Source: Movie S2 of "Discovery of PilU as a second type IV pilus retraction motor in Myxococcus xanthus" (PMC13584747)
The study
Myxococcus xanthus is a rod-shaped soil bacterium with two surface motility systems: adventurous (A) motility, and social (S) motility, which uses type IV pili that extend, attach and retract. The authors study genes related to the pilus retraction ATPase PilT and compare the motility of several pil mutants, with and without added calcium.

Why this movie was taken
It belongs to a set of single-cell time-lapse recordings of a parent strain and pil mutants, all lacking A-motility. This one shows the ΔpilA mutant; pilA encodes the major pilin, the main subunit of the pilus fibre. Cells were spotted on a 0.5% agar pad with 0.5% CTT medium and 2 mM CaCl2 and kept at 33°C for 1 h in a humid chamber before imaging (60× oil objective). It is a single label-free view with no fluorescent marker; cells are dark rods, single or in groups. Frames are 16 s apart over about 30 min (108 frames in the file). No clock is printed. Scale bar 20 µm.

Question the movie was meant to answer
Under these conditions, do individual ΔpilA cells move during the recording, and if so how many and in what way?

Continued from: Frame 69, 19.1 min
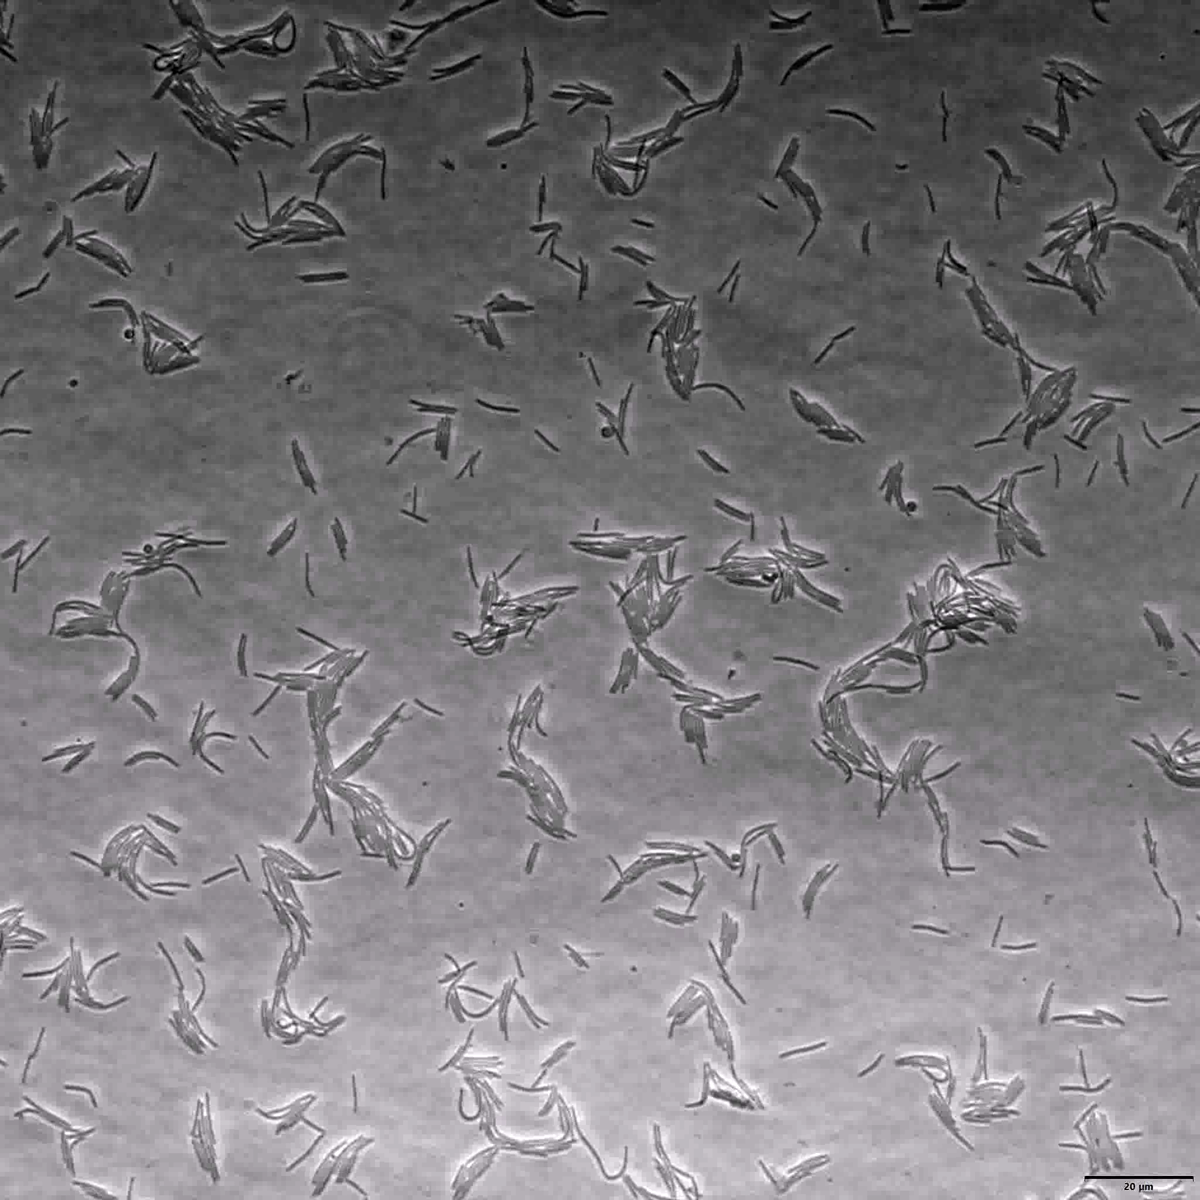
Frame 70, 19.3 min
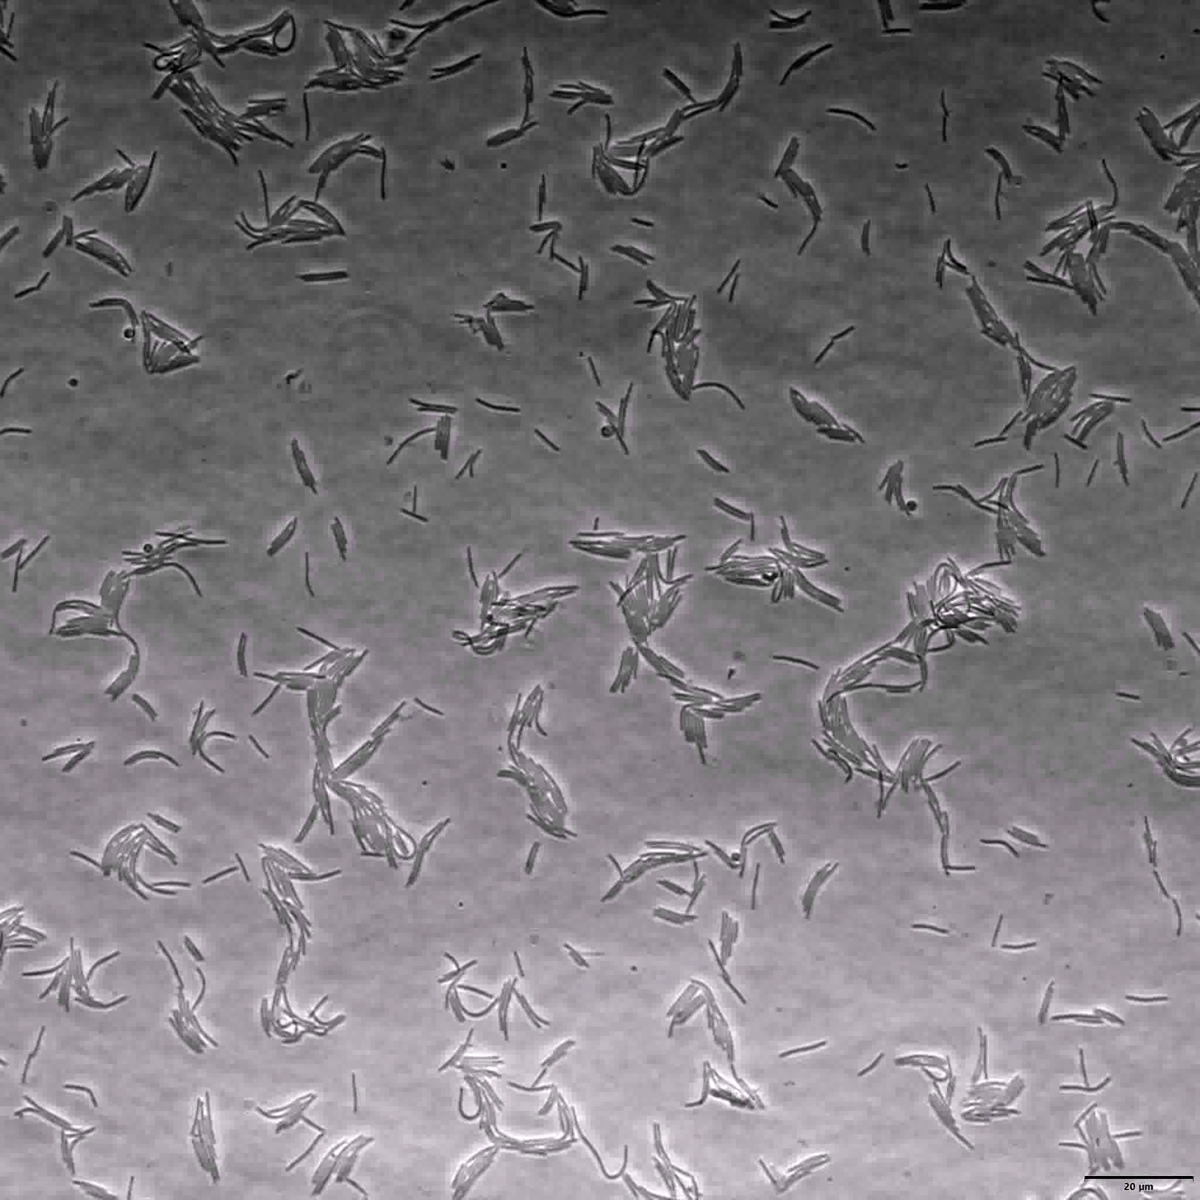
The ΔpilA cells do not visibly move in these 16 seconds: isolated rods, raft edges and the free ends of protruding cells keep their positions and angles, and no cell joins or leaves a group.

So short an interval says little about slow gliding, but it does test for sudden pulls. In other work, a type IV pilus retracts at around a micrometre per second, so even one productive retraction lasting a second or two could jerk a cell far enough to see here. No such jump appears, in touching cells or in lone ones. That fits PilT having no PilA fibre to reel in, although a pull too weak to overcome the cell's adhesion would also leave it in place.

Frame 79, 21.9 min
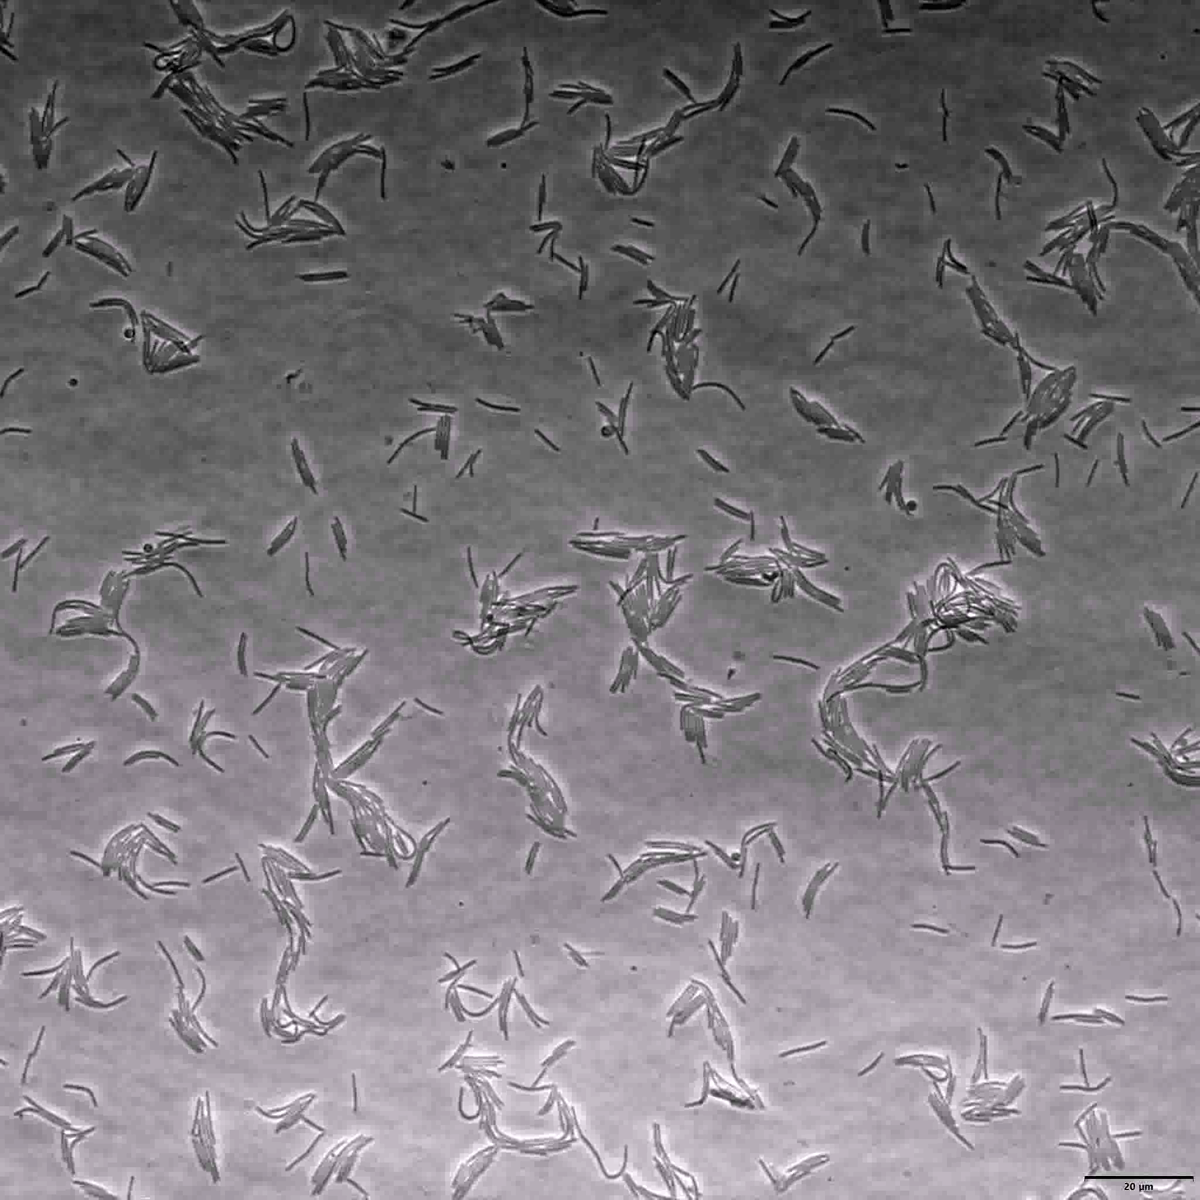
The ΔpilA cells still do not translocate: from 19.3 to 21.9 min the lone rods keep their positions, and the rafts and long chains keep their members, bends and protruding ends. No cell shows even a brief excursion, and none rounds up.

The result holds whether or not cells touch, and both matter. In other work, S-motile cells on 0.3% agar move mainly in groups, because pili need polysaccharide to pull against (PMC3016331), so the stillness of grouped cells is informative. This pad also permits movement by single cells: in the companion recording of the pilA-positive parent with the same calcium and agar, most lone rods leave their starting places within about ten frames. The immobility here is therefore not simply a property of the surface. Losing PilA, and with it the fibre PilT would retract, remains the likeliest cause, although reduced exopolysaccharide in a pilA mutant could contribute.

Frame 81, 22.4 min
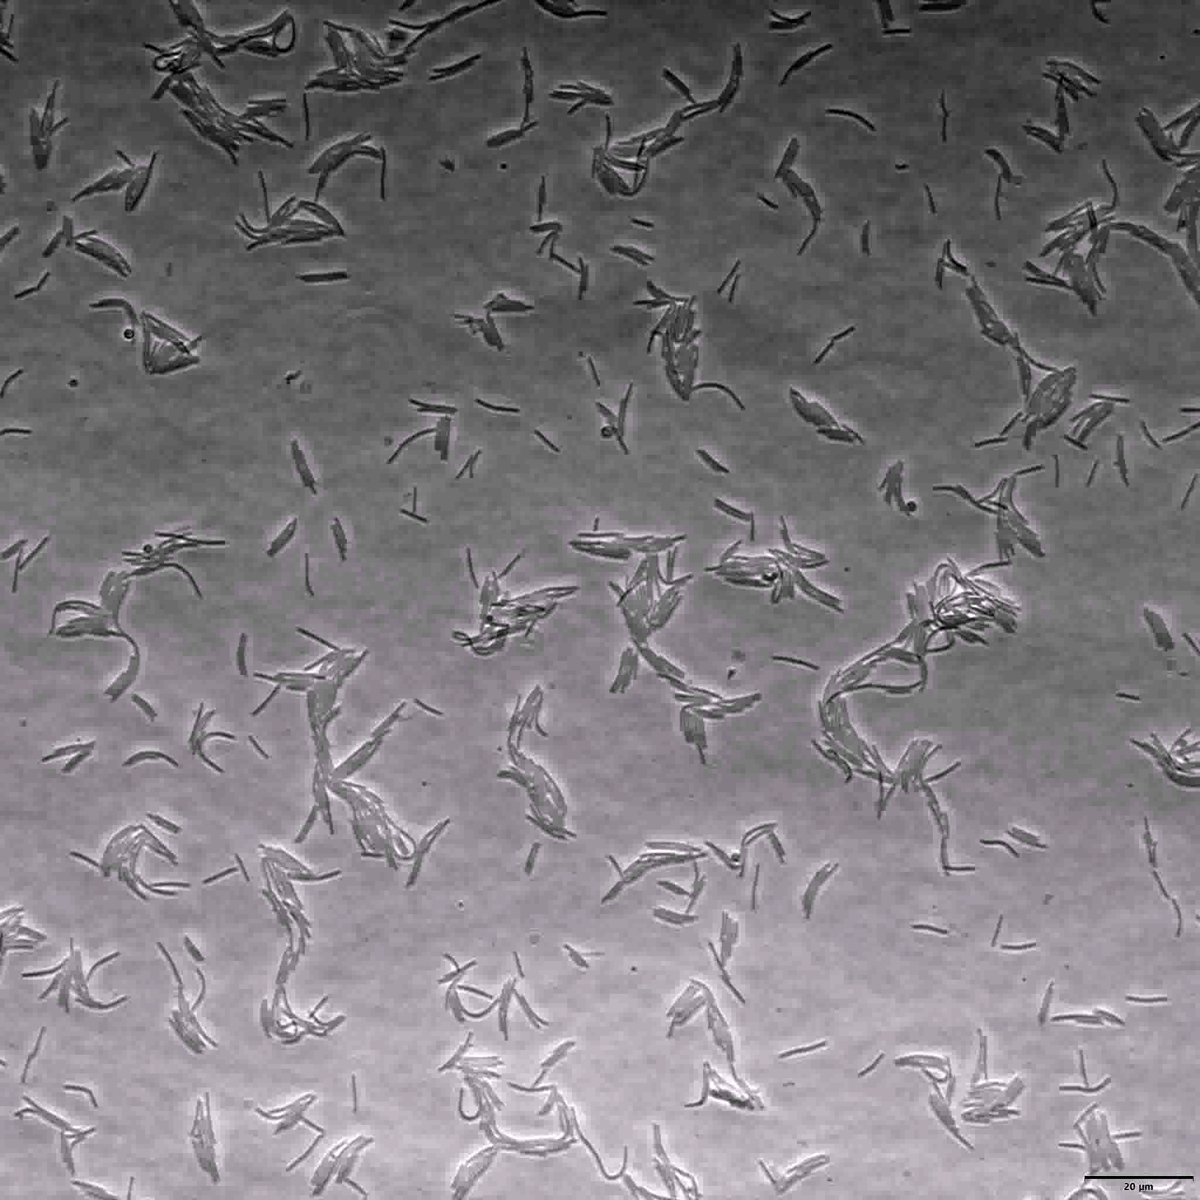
The ΔpilA cells do not translocate during these 32 seconds. Lone rods, raft edges and the free ends of protruding cells keep their positions and angles, and no cell joins or leaves a group. The strands inside the large looped tangle look slightly softer, but the whole field softens with them, so this is a focus change and not cells flexing.

The interval is too short to tighten the limit on slow gliding, but it adds another check against sudden pulls, and again none appears in either touching or lone cells. This fits a retraction system left without its PilA fibre. It cannot tell whether PilT is still active at the poles, because an idle motor and one with nothing to pull would leave the cells equally still.

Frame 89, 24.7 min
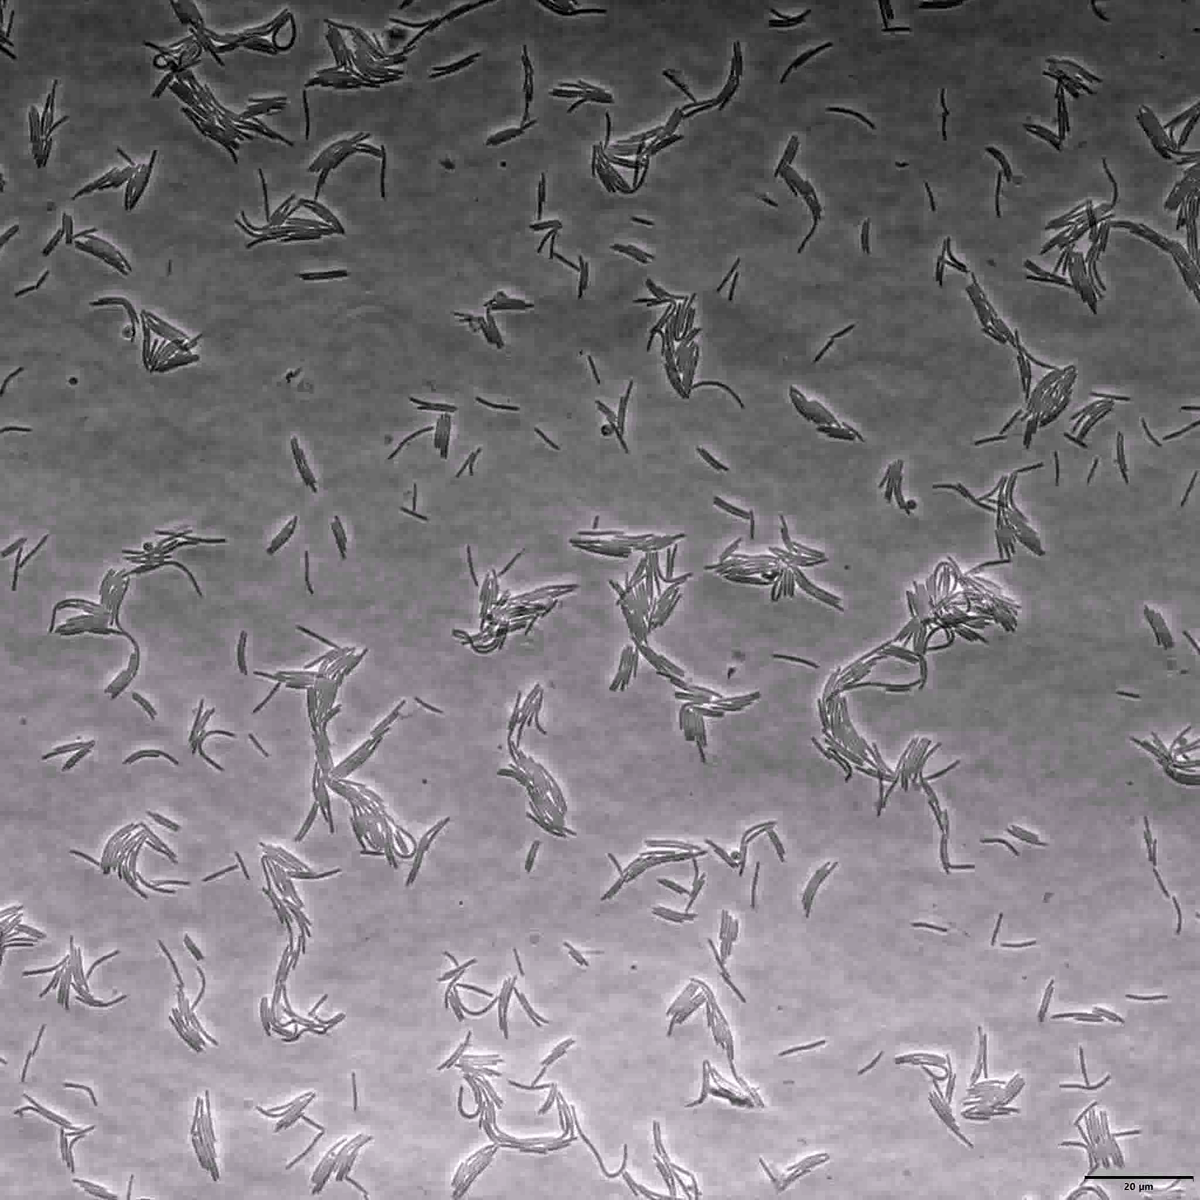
Another ΔpilA cell probably lyses between 22.4 and 24.7 min. Of two rods lying side by side near the edge of a group, one rounds up into a dark body about 2 µm across at 23.2 to 23.5 min and is gone by 23.8 min, leaving its partner and a faint remnant. This repeats the collapse seen in the crescent raft, without a long bowing phase. The partner neither rounds up nor shifts, so the failure is confined to one cell; adhesion evidently holds the survivor even when its neighbour is lost.

No cell translocates: lone rods, raft members and the protruding ends of chains otherwise keep their positions and angles, and the crisper boundaries in the last frame are a whole-field focus change. Growth also becomes relevant over this span. In other work, *M. xanthus* doubles in roughly 4 to 6 h in rich medium, so by now a cell could have lengthened by a few tenths of a micrometre, and probably less on this dilute medium. That is near the detection limit and would not carry a whole cell forward.

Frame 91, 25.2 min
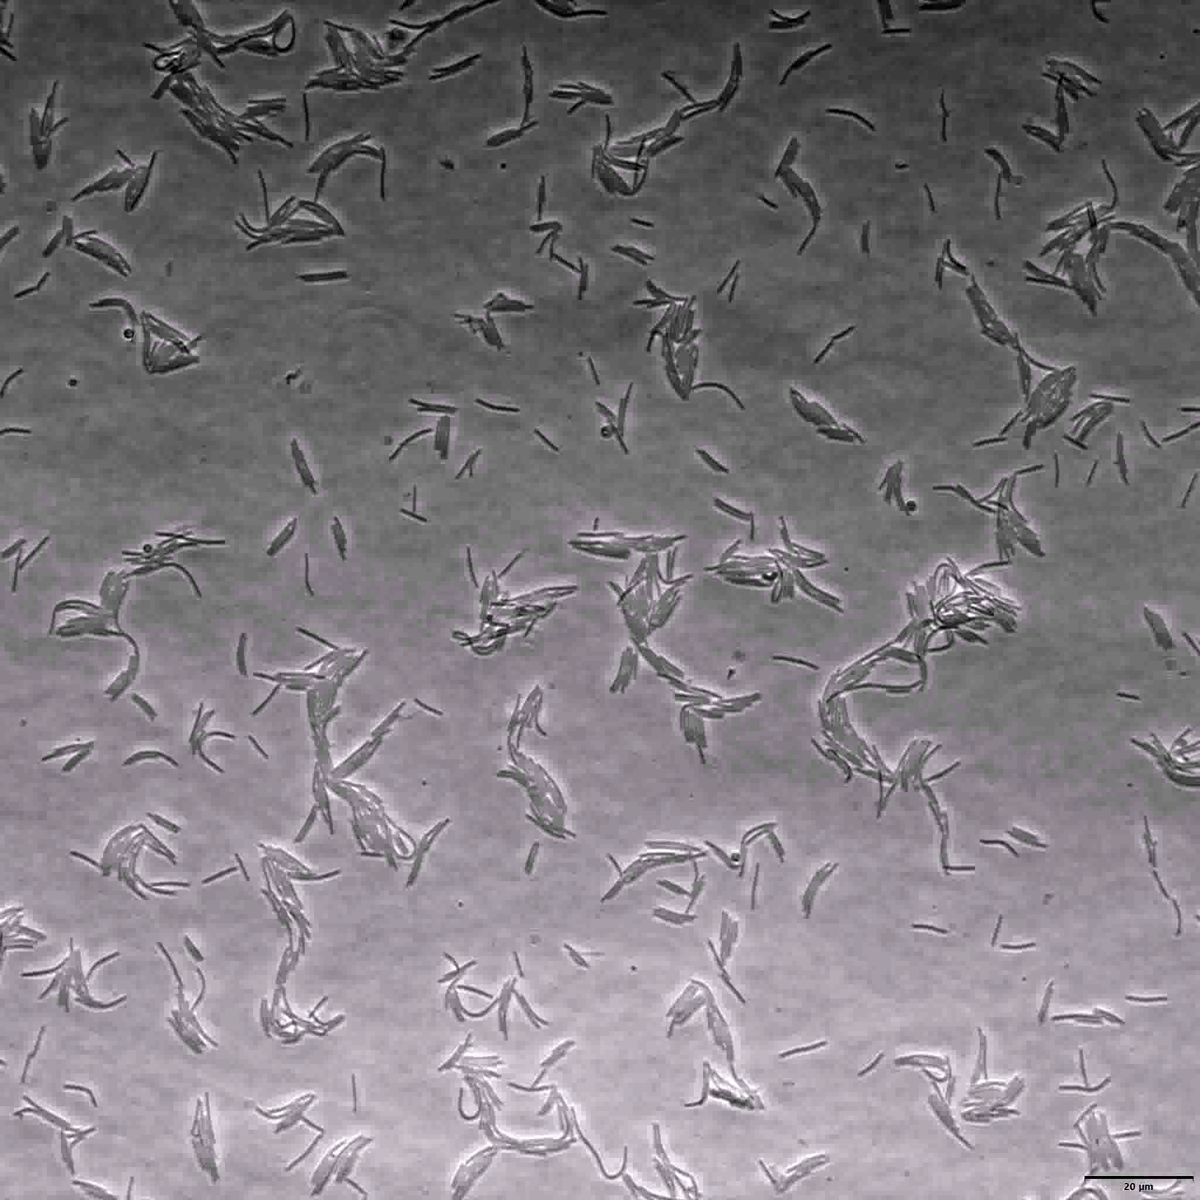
The ΔpilA cells still do not translocate between 24.7 and 25.2 min: lone rods keep their positions and angles, and rafts, chains and loops keep their contacts. The cell edges and the small round bodies beside some groups change contrast across the field without moving, which points to a focus shift. The strands of the looped tangle change in the same way, supporting the imaging explanation over flexing.

Half a minute adds little to the limit on slow gliding, but it again shows no sudden displacement of a touching or isolated cell. This remains what would be expected if the cells cannot build a PilA fibre to anchor and retract. It does not show that PilT is inactive, since the motor's activity is invisible here without a pilus to pull.

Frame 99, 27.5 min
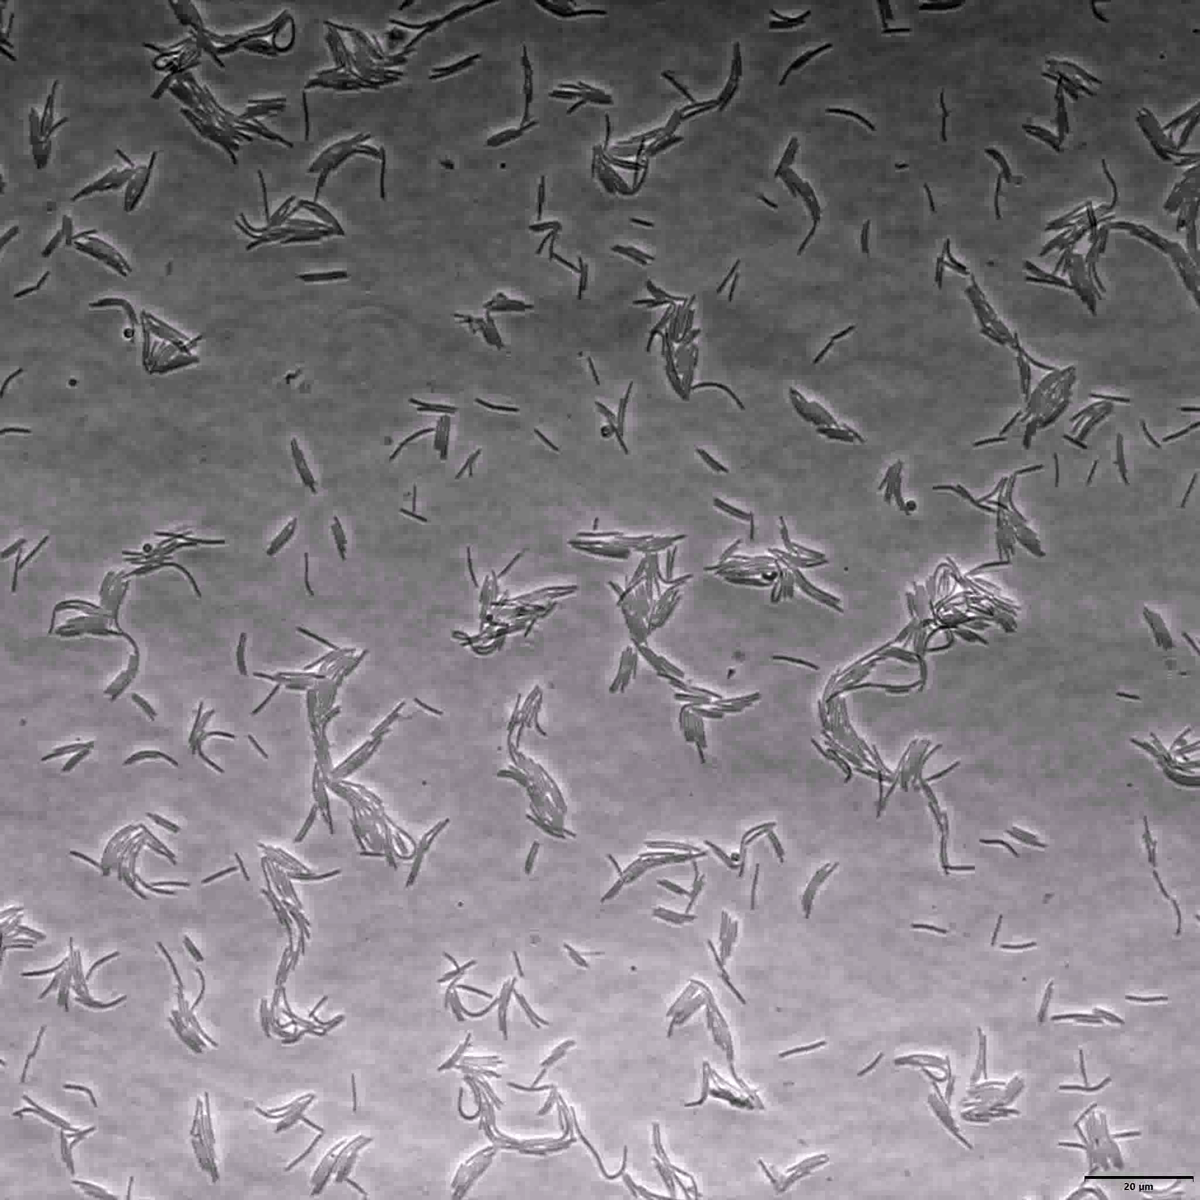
The ΔpilA cells still do not translocate between 25.2 and 27.5 min. Lone rods keep their positions and angles, and the rafts, the long curved chain and its looped tangle keep their members and free ends, with only slight contrast changes that move no cell. No cell rounds up here, and the rod that lost its partner at about 23.8 min stays where it was. Close to the end, none of the several hundred cells in view has made a recognisable run; the only clear changes are the occasional deaths.

The missing step is probably force transmission rather than the control of direction. In other work, *M. xanthus* sets its leading pole with the MglA polarity system and switches it through Frz signalling, relocating PilT between poles (PMC7519303). That switching could be continuing here, but without a PilA fibre a change of leading pole would produce no visible reversal. These label-free cells cannot show whether the polarity system is active.

